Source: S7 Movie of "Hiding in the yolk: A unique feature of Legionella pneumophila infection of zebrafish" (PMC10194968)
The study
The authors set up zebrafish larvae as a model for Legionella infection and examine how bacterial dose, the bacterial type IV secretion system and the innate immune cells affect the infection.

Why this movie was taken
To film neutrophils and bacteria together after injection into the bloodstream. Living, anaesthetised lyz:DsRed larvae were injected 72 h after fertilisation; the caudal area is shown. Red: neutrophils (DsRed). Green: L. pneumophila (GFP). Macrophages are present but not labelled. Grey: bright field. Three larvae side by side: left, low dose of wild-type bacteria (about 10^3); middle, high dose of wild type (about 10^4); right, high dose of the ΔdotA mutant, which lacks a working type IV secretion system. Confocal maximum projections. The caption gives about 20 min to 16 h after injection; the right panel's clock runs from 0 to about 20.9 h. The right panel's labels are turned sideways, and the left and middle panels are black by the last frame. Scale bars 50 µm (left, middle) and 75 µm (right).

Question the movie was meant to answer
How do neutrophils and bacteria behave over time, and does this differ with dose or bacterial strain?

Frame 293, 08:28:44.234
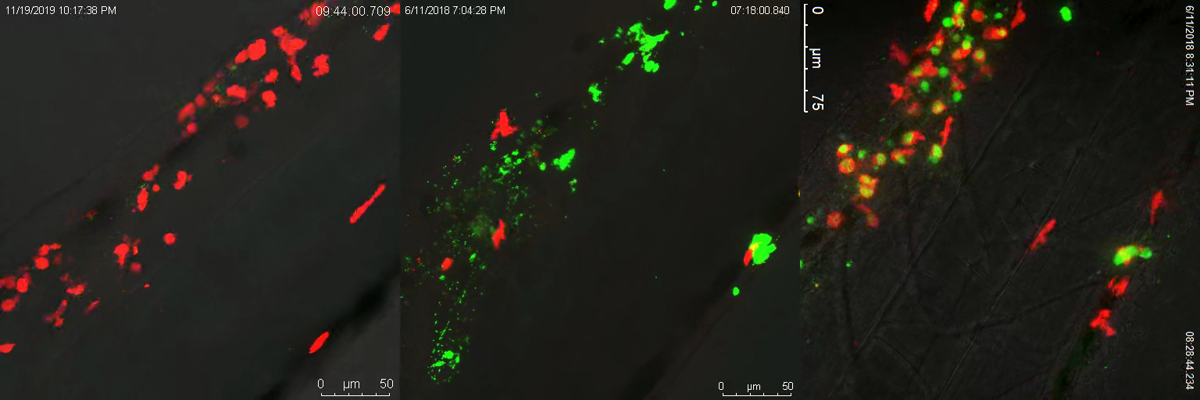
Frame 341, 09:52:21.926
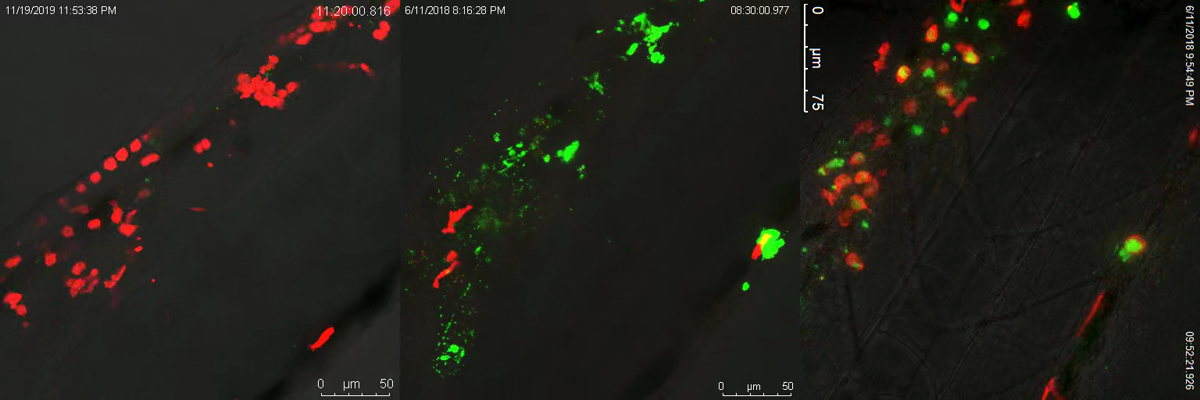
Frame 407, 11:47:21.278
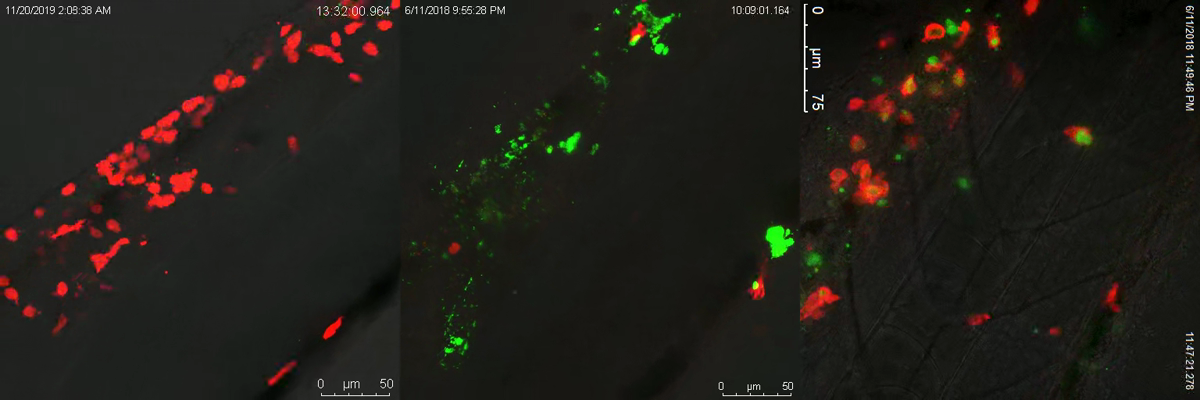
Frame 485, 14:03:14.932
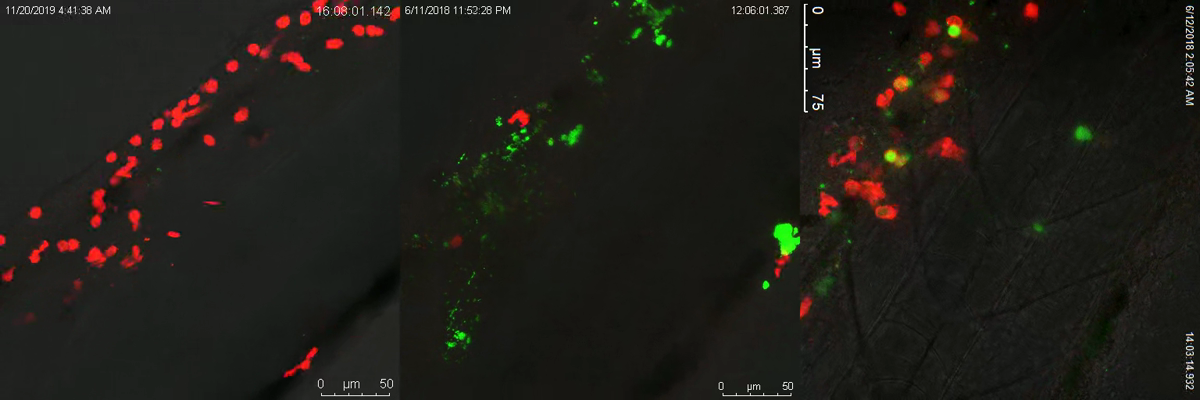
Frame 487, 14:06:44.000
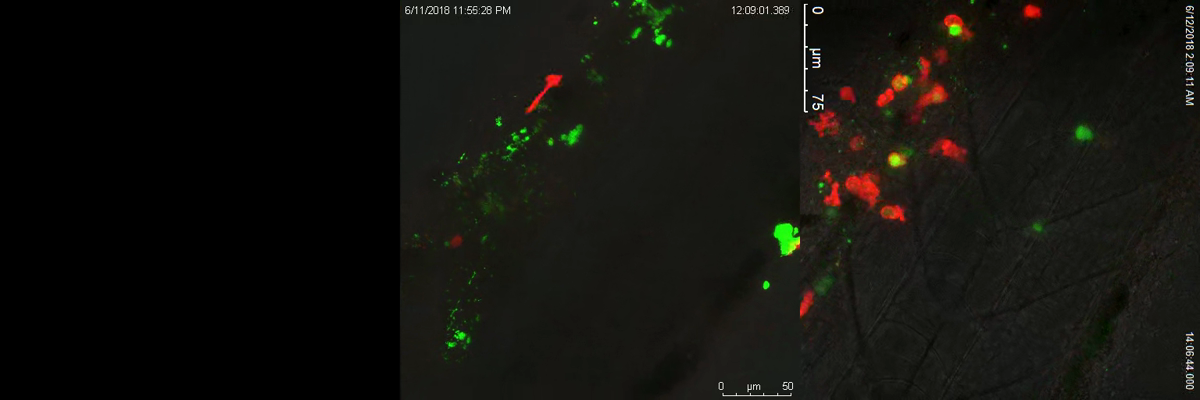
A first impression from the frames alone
A neutrophil travels with a GFP body and later leaves it behind. Seen: DsRed and GFP leave the tail edge together, settle in tissue between the edge and the main mass, and the DsRed stretches away by about 12 h 54 min; by 13 h 18 min only a compact GFP body remains and persists to the end. Known: neutrophil-to-macrophage transfer of fungal spores has been described in zebrafish. Inference: expulsion of cargo, transfer to an unlabelled macrophage, escorting a laden macrophage, or death of the neutrophil.

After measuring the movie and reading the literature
A neutrophil parts from its bacterial load
In one zebrafish larva given a Legionella mutant that lacks its secretion system, one neutrophil wrapped around a cell-sized clump of bacteria left the tail edge with it, stayed wrapped around it in one place for over two hours, and then disappeared within about 14 minutes, leaving the clump intact.

This is one event in one larva. With no macrophage label and no z-stack, whether the bacteria were ever inside the neutrophil, and who held them afterwards, could not be tested.

What is seen is clear. At the tail edge of the ΔdotA larva a bacterial clump is broken up while neutrophils visit it, and by about 9.7 h one piece has a red rim. Between 10.2 and 10.6 h red and green leave together; the last step covers about 45 µm in 3.5 min and ends with red on the leading side. For the next 2 h 16 min the GFP body hardly moves or changes shape while the neutrophil around it keeps extending protrusions. From 12 h 54 min the red stretches left, and it is gone by 13 h 7 min; the GFP stays nearly unchanged.

Was the neutrophil only leaning on the clump? Two contacts in the same panel, measured the same way, gave rims of 12-39%; this one had 56-93%. Yet 3 of the 4 bodies I tracked in the tissue moved without a red rim, so unlabelled carriers are common. One had a neutrophil against it for about 2 h, which then crawled off in plain view. The body itself moved 7 µm without red about 1.4 h after the parting.

Did the neutrophil die? The paper reads lost red with surviving GFP as death for wild type. The two S8 deaths I measured were rounded cells losing most red in about 1.5-6 min. Here the cell was stretched and the fade took about 14 min. A visiting neutrophil was equally dim at this spot and vanished in one interval, so leaving the imaged depth is likelier. But no departing cell could be followed, and constant GFP is also seen in deaths, so death stays open.

I put carriage and later parting by a living neutrophil at 45%, an unlabelled laden cell escorted by a neutrophil at 30%, death at 18%, other at 7%.

The paper says neutrophils engulfed and cleared ΔdotA bacteria; Fig 5B prints both endpoints without comment, and Fig 4 and S6 Fig do not show the event. The nearest opened paper describes β-glucan-driven shuttling of fungal spores from living neutrophils to macrophages in zebrafish. A bacterial version is a candidate only. Two-colour phagocytes with bacteria in a third colour, in deeper and faster 3D, would decide.

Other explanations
1. The body was inside an unlabelled phagocyte, probably a macrophage, throughout, and the neutrophil wrapped round it or followed it (about 30%). For: 3 of 4 tracked tissue bodies move without a red rim. Body 2 covers tens of µm, starting at frame 521 before any neutrophil contact; a neutrophil then sits against it for about 2 h and leaves. Body 1 later moves alone. Against: body 2's contact rim was 13-39%, body 1's 56-93%; red over body 1 was 65-79, over body 2 mostly 12-50, with one transient 105 at frame 541. Only body 1 made a 13 µm/min red-led step.

2. The neutrophil died and its DsRed leaked out (about 18%). For: red lost with GFP kept is the paper's sign of death with wild type; red dims and spreads at 445-451. S8 deaths are not all instant: cell 6 dims from 674k to 31k over four 1.5 min frames, so gradual fading alone is no argument. Against: both measured S8 cells (2 of 6) are rounded and lose most red within about 1.5-6 min; this cell was motile, polarised, moved its red centroid about 8 µm and took about 14 min. Neutrophil debris does occur in the panel (red bead, frames 585-657).

3. Other (about 7%). Several neutrophils in turn, a laden neutrophil engulfed by a macrophage that quenches DsRed, or overlap in projection. The rim lasting 40 kept frames argues against chance overlap.

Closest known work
PMC6746390 (passages opened), nearest: living zebrafish neutrophils pass engulfed fungal spores to macrophages by a tether ('shuttling'), both cells staying motile. β-glucan is sufficient; uncoated beads were not shuttled. Same: larval zebrafish, living neutrophil, drawn-out shape at parting, cargo left. Different: fungal or β-glucan cargo, both cell types labelled, early timing (no T. marneffei shuttle after 2 h). What is left as new here is only a candidate: a bacterial, cell-sized (about 9-14 µm) mass, about 13 h in, no visible recipient, n = 1.

PMC3764221 (passages opened): Shigella in zebrafish; neutrophils kill engulfed bacteria (diffuse, fading GFP) and collect dying infected macrophages. Same tissue and labels, transfer the other way; supports rival 1 or mixed cargo.

PMC3430864 (abstract only): non-lytic expulsion of Candida from macrophages; other cell and microbe.

PMC4786427 (abstract only): bacteria passed between macrophages with trogocytosis.

PMC12229712 (abstract only): macrophages trap live infected neutrophils whole.

Nine searches of openly licensed titles and abstracts found no report of Legionella released or handed over by a living neutrophil.

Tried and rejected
- Spliced or repeated frames: none.
- Drift as the cause of the body's later move: rejected; tissue moved less than 0.5 px from 501 to 519, body about 10 px.
- Bleed-through as the red signal: rejected; about 12 against 65-79.
- Global focus loss: rejected; GFP constant, other neutrophils sharp.
- Simple side-by-side contact as the source of the rim: not supported; same metric gives 12-39% for two contacts.
- Following the departing neutrophil: failed, other red cells too close.
- S6 as a test of the carrier: inconclusive; a GFP body without visible mCherry shifts slowly through tissue (frames 61-173), so lack of label does not name the carrier.
- Summed red, or constant GFP, as a test of death versus departure: neither discriminates.

